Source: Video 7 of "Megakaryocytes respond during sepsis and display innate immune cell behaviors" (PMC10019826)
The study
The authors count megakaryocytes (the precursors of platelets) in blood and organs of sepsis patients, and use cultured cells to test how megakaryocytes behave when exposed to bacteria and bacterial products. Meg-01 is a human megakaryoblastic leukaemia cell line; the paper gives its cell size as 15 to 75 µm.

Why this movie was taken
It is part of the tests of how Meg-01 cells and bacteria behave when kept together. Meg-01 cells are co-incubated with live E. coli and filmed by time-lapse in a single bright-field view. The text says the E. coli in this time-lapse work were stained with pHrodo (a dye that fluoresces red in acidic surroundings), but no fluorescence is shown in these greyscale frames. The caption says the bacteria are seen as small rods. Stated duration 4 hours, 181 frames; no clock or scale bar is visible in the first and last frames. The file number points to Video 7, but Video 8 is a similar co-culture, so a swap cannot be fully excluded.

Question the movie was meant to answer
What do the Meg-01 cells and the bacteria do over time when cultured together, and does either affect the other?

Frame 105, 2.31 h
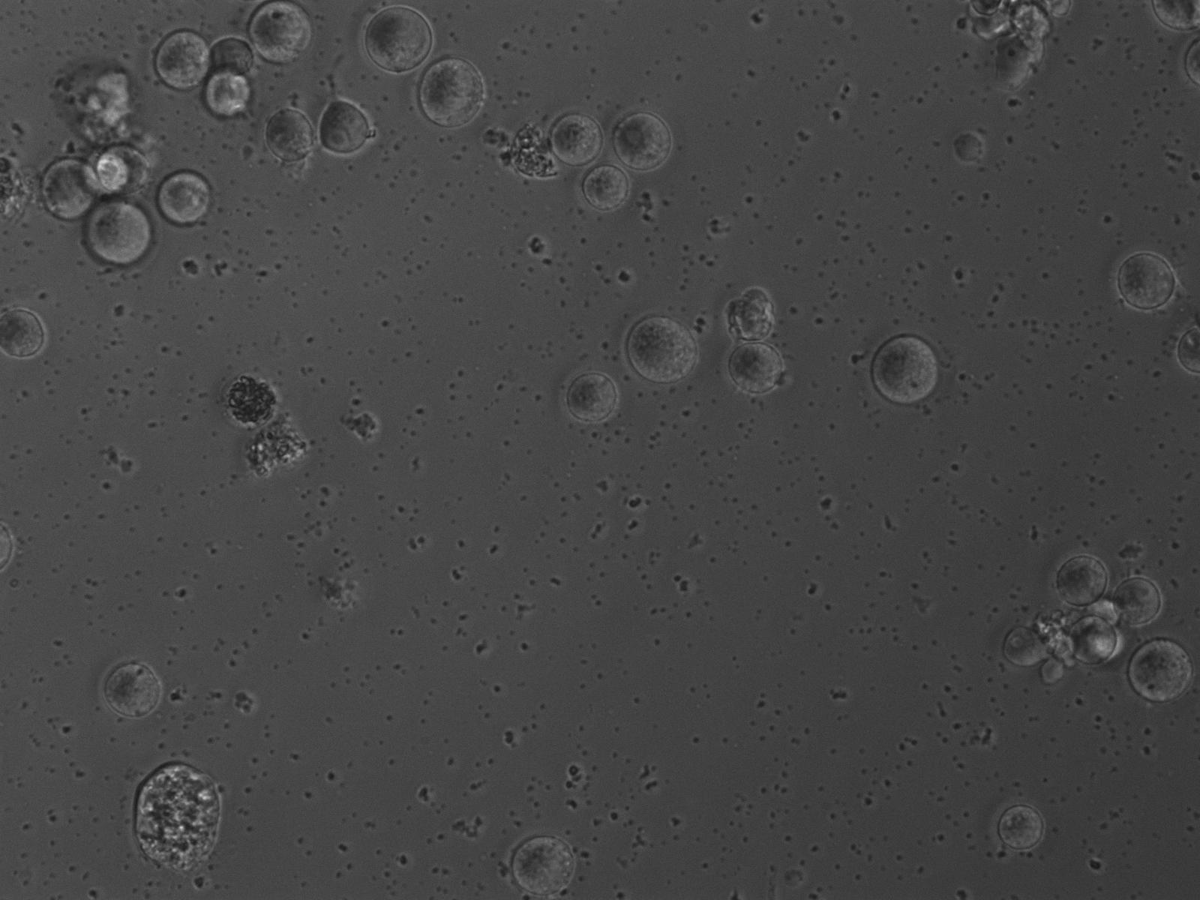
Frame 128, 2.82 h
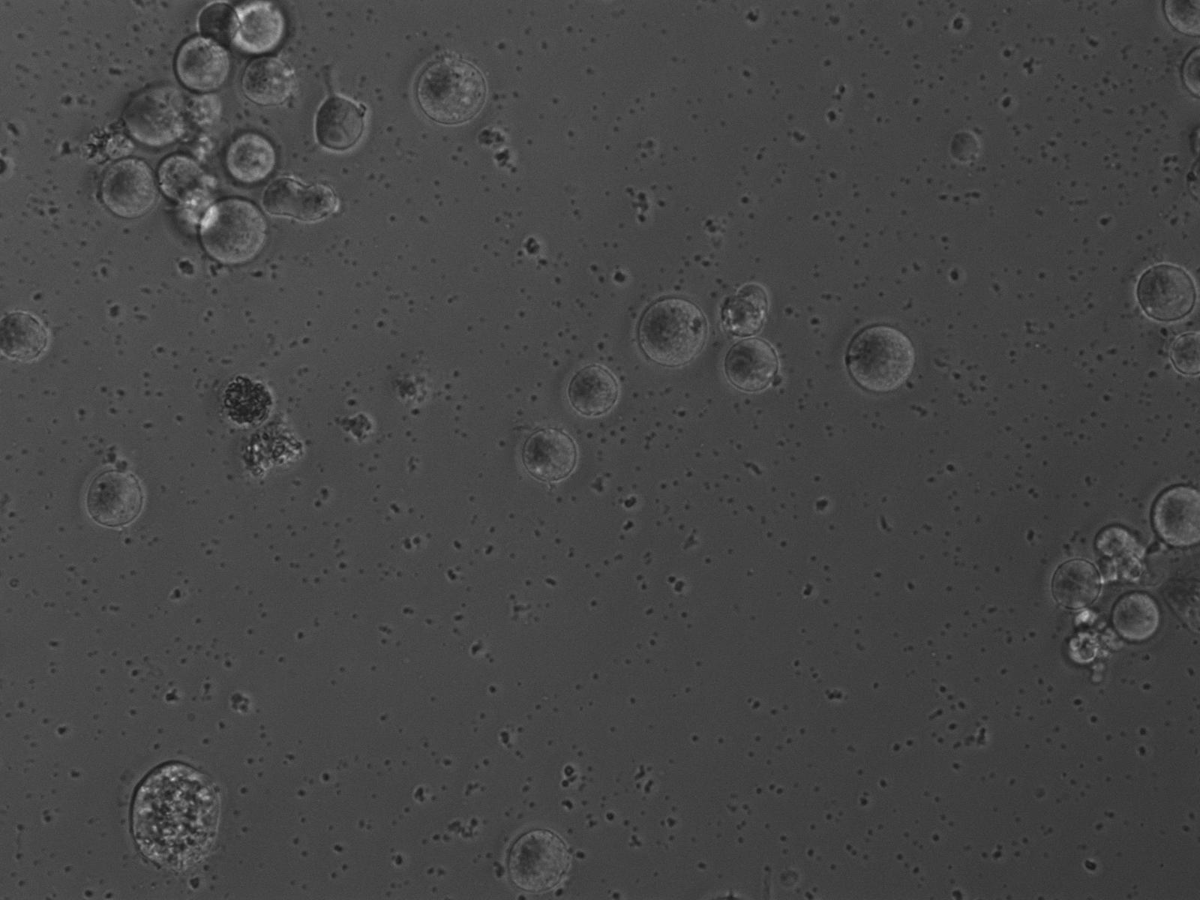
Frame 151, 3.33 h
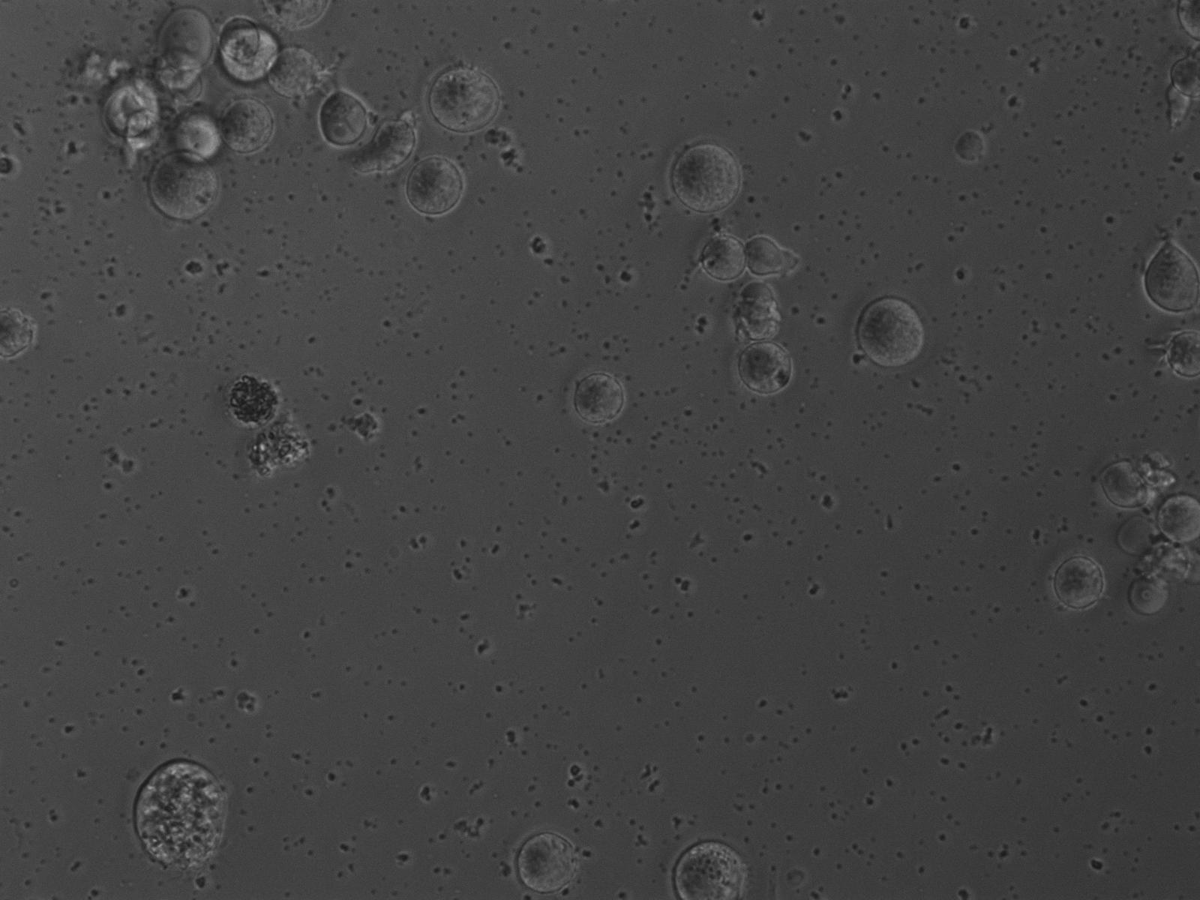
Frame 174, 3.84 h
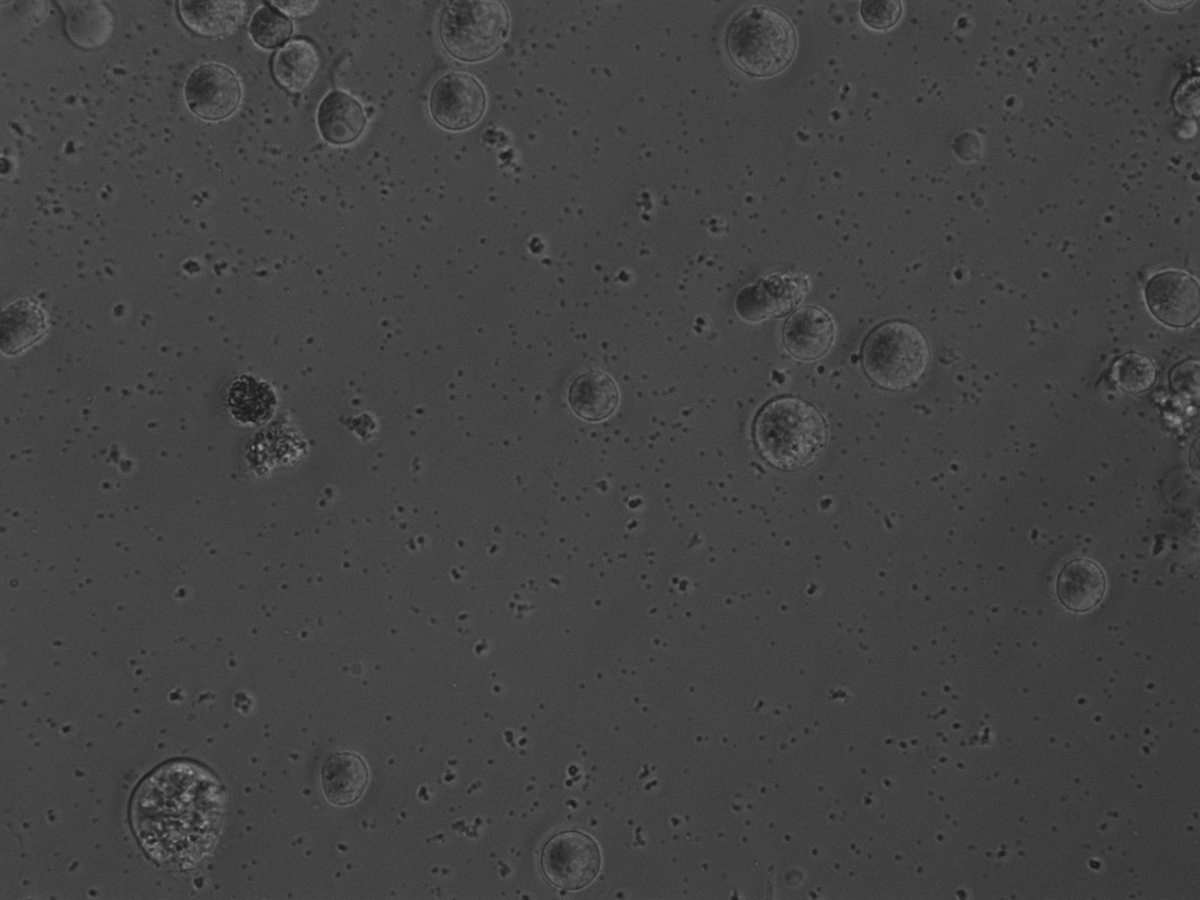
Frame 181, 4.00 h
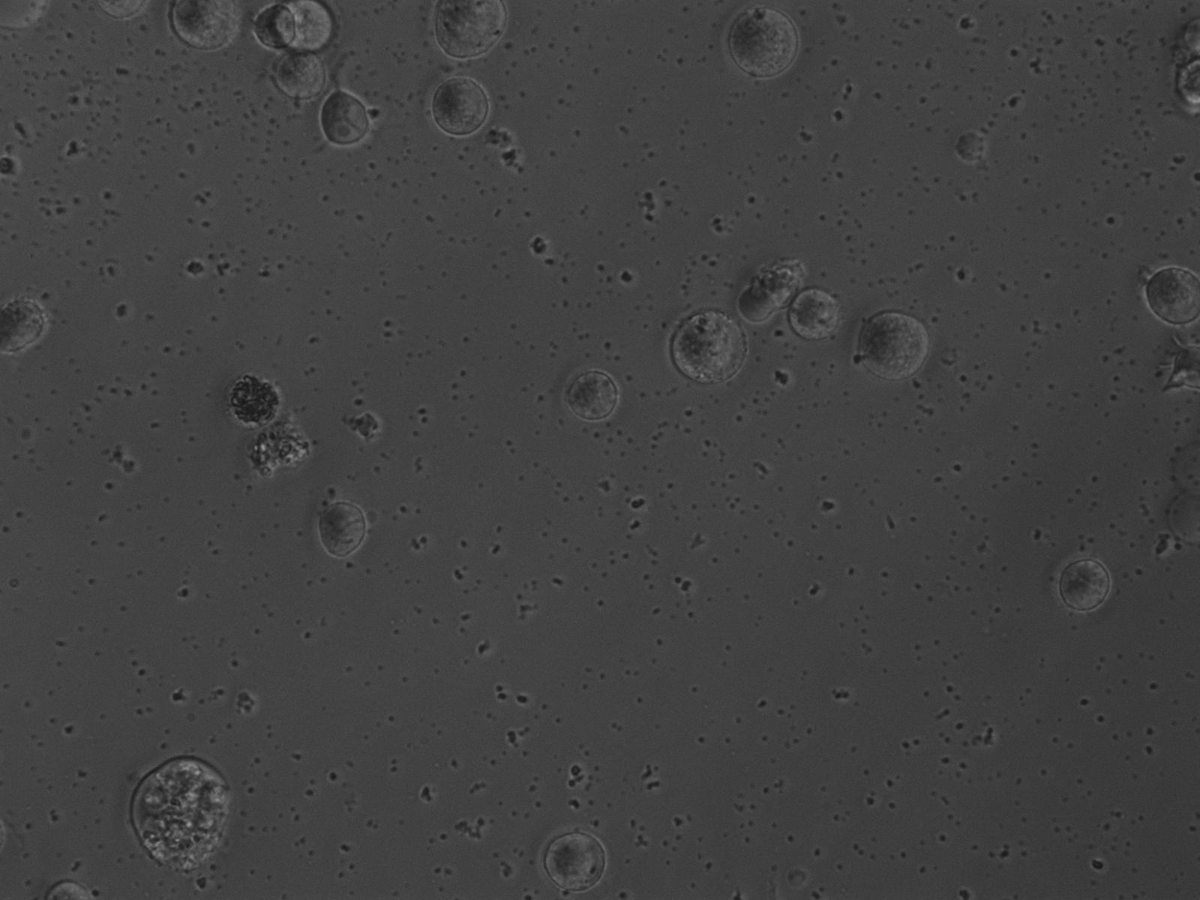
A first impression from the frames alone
A cell pinches into two touching bodies, becomes single again and then draws out a neck once more. Seen: the tracked cell turns ragged, elongates at about 3.20 h, becomes a dumbbell and then two touching bodies by 3.24 h. One body shrinks against the other, a single round cell of about the original size is present by 3.60 h, and a neck and lobe return at about 3.73 h. Established: cleavage furrows can regress in megakaryoblasts, which raises ploidy. Inference: the speed, the earlier blebbing and the repeat favour a migrating ring of cortical contraction over failed cytokinesis, but bright field cannot decide. If it is a contractile oscillation, division-like shapes in such films could be miscounted as divisions.

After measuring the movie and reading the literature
A cell that looks divided swallows its lobe
A crawling blood-precursor cell pushed out a large, smooth lobe behind a tight neck, looked like two touching cells for about 19 minutes, and then took the lobe back and was one cell of roughly the original size, so the shape was probably not a completed division.

Missing first: this bright-field film has no DNA, actin or myosin label and no comparable bacteria-free control. What the cell does can be described; why it does so cannot be tested.

The event is real. One Meg-01 cell, followed frame by frame, crawls in, turns ragged, sends a protrusion forward (144), stretches (145), becomes a dumbbell (146) and by 147 looks like two touching cells. After about 19 minutes it is one round cell again (162). Nothing joins it and nothing is left behind. A later neck and lobe (169-171) run off the image edge. A second cell does the same more briefly: single at 40-43, two bodies at 45-49, single at 52-53. That is 2 of 2 followed cells, both picked because they showed it; how common it is was not counted.

The two bodies differ. One keeps the granules, the other is smooth (texture 2.0-3.2 against 1.3-1.85). Estimated volume is 82-88k px3 before, 82-83k in three two-body frames, 75k at 160, and 83-87k after. Against this, a first tracing gave 68-76k before, and 161 gives only 62-70k with a poor outline. So volume is conserved only roughly. The lobe does not dwindle away, as first reported: it keeps most of its volume until late, then disappears within one 80 s interval.

In the first cell the lobe points along the path at 149-154 and against it at 157-161, with mixed values between, and then is taken in. This switch is measured in one cell.

The best inference is bleb-like amoeboid migration. Stable-bleb cells have a belt-like cortical constriction (PMC4328143), and leader blebs a myosin-rich neck (PMC8253594). Pointed lobe tips leave room for an actin-driven pseudopod. Failed division is unlikely, given the fast neck, the unequal contents, the constant motion and the second cell's 8-minute cycle, but is not excluded. The first reader was right to prefer contraction over division; a travelling ring or oscillation is not shown.

Other movies do not confirm it: one ambiguous dumbbell in Video 8, and three films too slow to tell. Any role of bacteria is untested.

The paper mentions pseudopod-like structures, arms and morphological change; Figures 3, 4 and 5 do not show the sequence.

What is left is a new instance of a known kind of motility, and a narrow caution: in this film, a two-body Meg-01 shape lasting up to 19 minutes did not end as two cells.

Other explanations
(1) Failed cytokinesis with furrow regression, about 0.08. For: two bodies with an interface-like line; a polyploidising cell type. Against: no still, rounded mitotic phase seen (though cell 1 is round at 140-143); unequal bodies and contents; neck complete within about two frames; motion throughout; cell 2 forms and loses its lobe in about 8 min. Needed test: DNA imaging; cannot be run.
(2) Travelling contractile ring or true oscillation as a distinct mechanism (first reader), about 0.10. For: the granular body grows from about 44k to 53-55k px3 over 147-156 and the shape recurs. Against: one full cycle and one truncated start in cell 1, one clean cycle in cell 2, so no period; the lobe keeps its size for most of the time and then empties fast. It overlaps with the bleb reading, whose neck is also a contractile belt. Needed test: myosin or anillin reporter; cannot be run.
(3) Neck imposed by squeezing between neighbours, about 0.05. For: at 146-147 cell 1 passes between a large and a crumpled cell; cell 2 touches a neighbour at its granular end. Against: the neck of cell 1 persists at 153-161 away from that gap.
(4) A second cell arriving, leaving or overlapping, about 0.02. Against: continuity and similar single-cell size before and after.
Separate from these: whether E. coli or LPS causes it is untested.

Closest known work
Nearest: PMC4328143 (opened at keyword passages), stable-bleb motility in zebrafish progenitors. Same: pear/balloon shape, belt-like constriction, reversible, no external gradient needed. Differs: species, labelled myosin, stable polarity. Left as new here: a human megakaryoblastic line; a lobe that goes from leading to trailing and is taken in, leaving one cell (1 cell measured).
PMC8253594 (opened at keyword passages): leader blebs in confined melanoma with a myosin-rich neck; loss of ADF and cofilin-1 gives long necks and blebs that often fail to retract. Differs: deliberate confinement, cell type.
PMC5010735 (opened at keyword passages): zebrafish progenitors bleb more during tumbles that reorient them; no two-body shape.
PMC6391022 (abstract only): bleb inflation at constant total cell volume in zebrafish germ cells.
PMC11068741 (abstract only): bleb-bearing amoeboid THP-1 monocytes in channels.
PMC11090133 (abstract only): late cytokinetic regression in human hepatocytes, the division rival.
PMC6211653 (abstract only): mouse megakaryocytes enter sinusoids mostly as large protrusions.

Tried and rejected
Automatic local-contrast segmentation merged the cell with bacteria and neighbours and lost track; discarded. First outline tracing fitted poorly at the top rim in 140-143 and at 157, 160 and 161; retraced in a check, better at 140-143 and 160, still poor for the lobe at 157 and for the body at 161. Neck width not measured: the halo hides the bridge. No period estimated. Cell 2's later necked shapes (55-70), first listed as repeats, were withdrawn as clean repeats because another cell touches it. Videos 1, 3 and 6 rejected as controls: too slow. No physical scale, so no speeds. Searches for rhythmic shape oscillation and for hand-mirror or dumbbell locomotion gave no direct match.

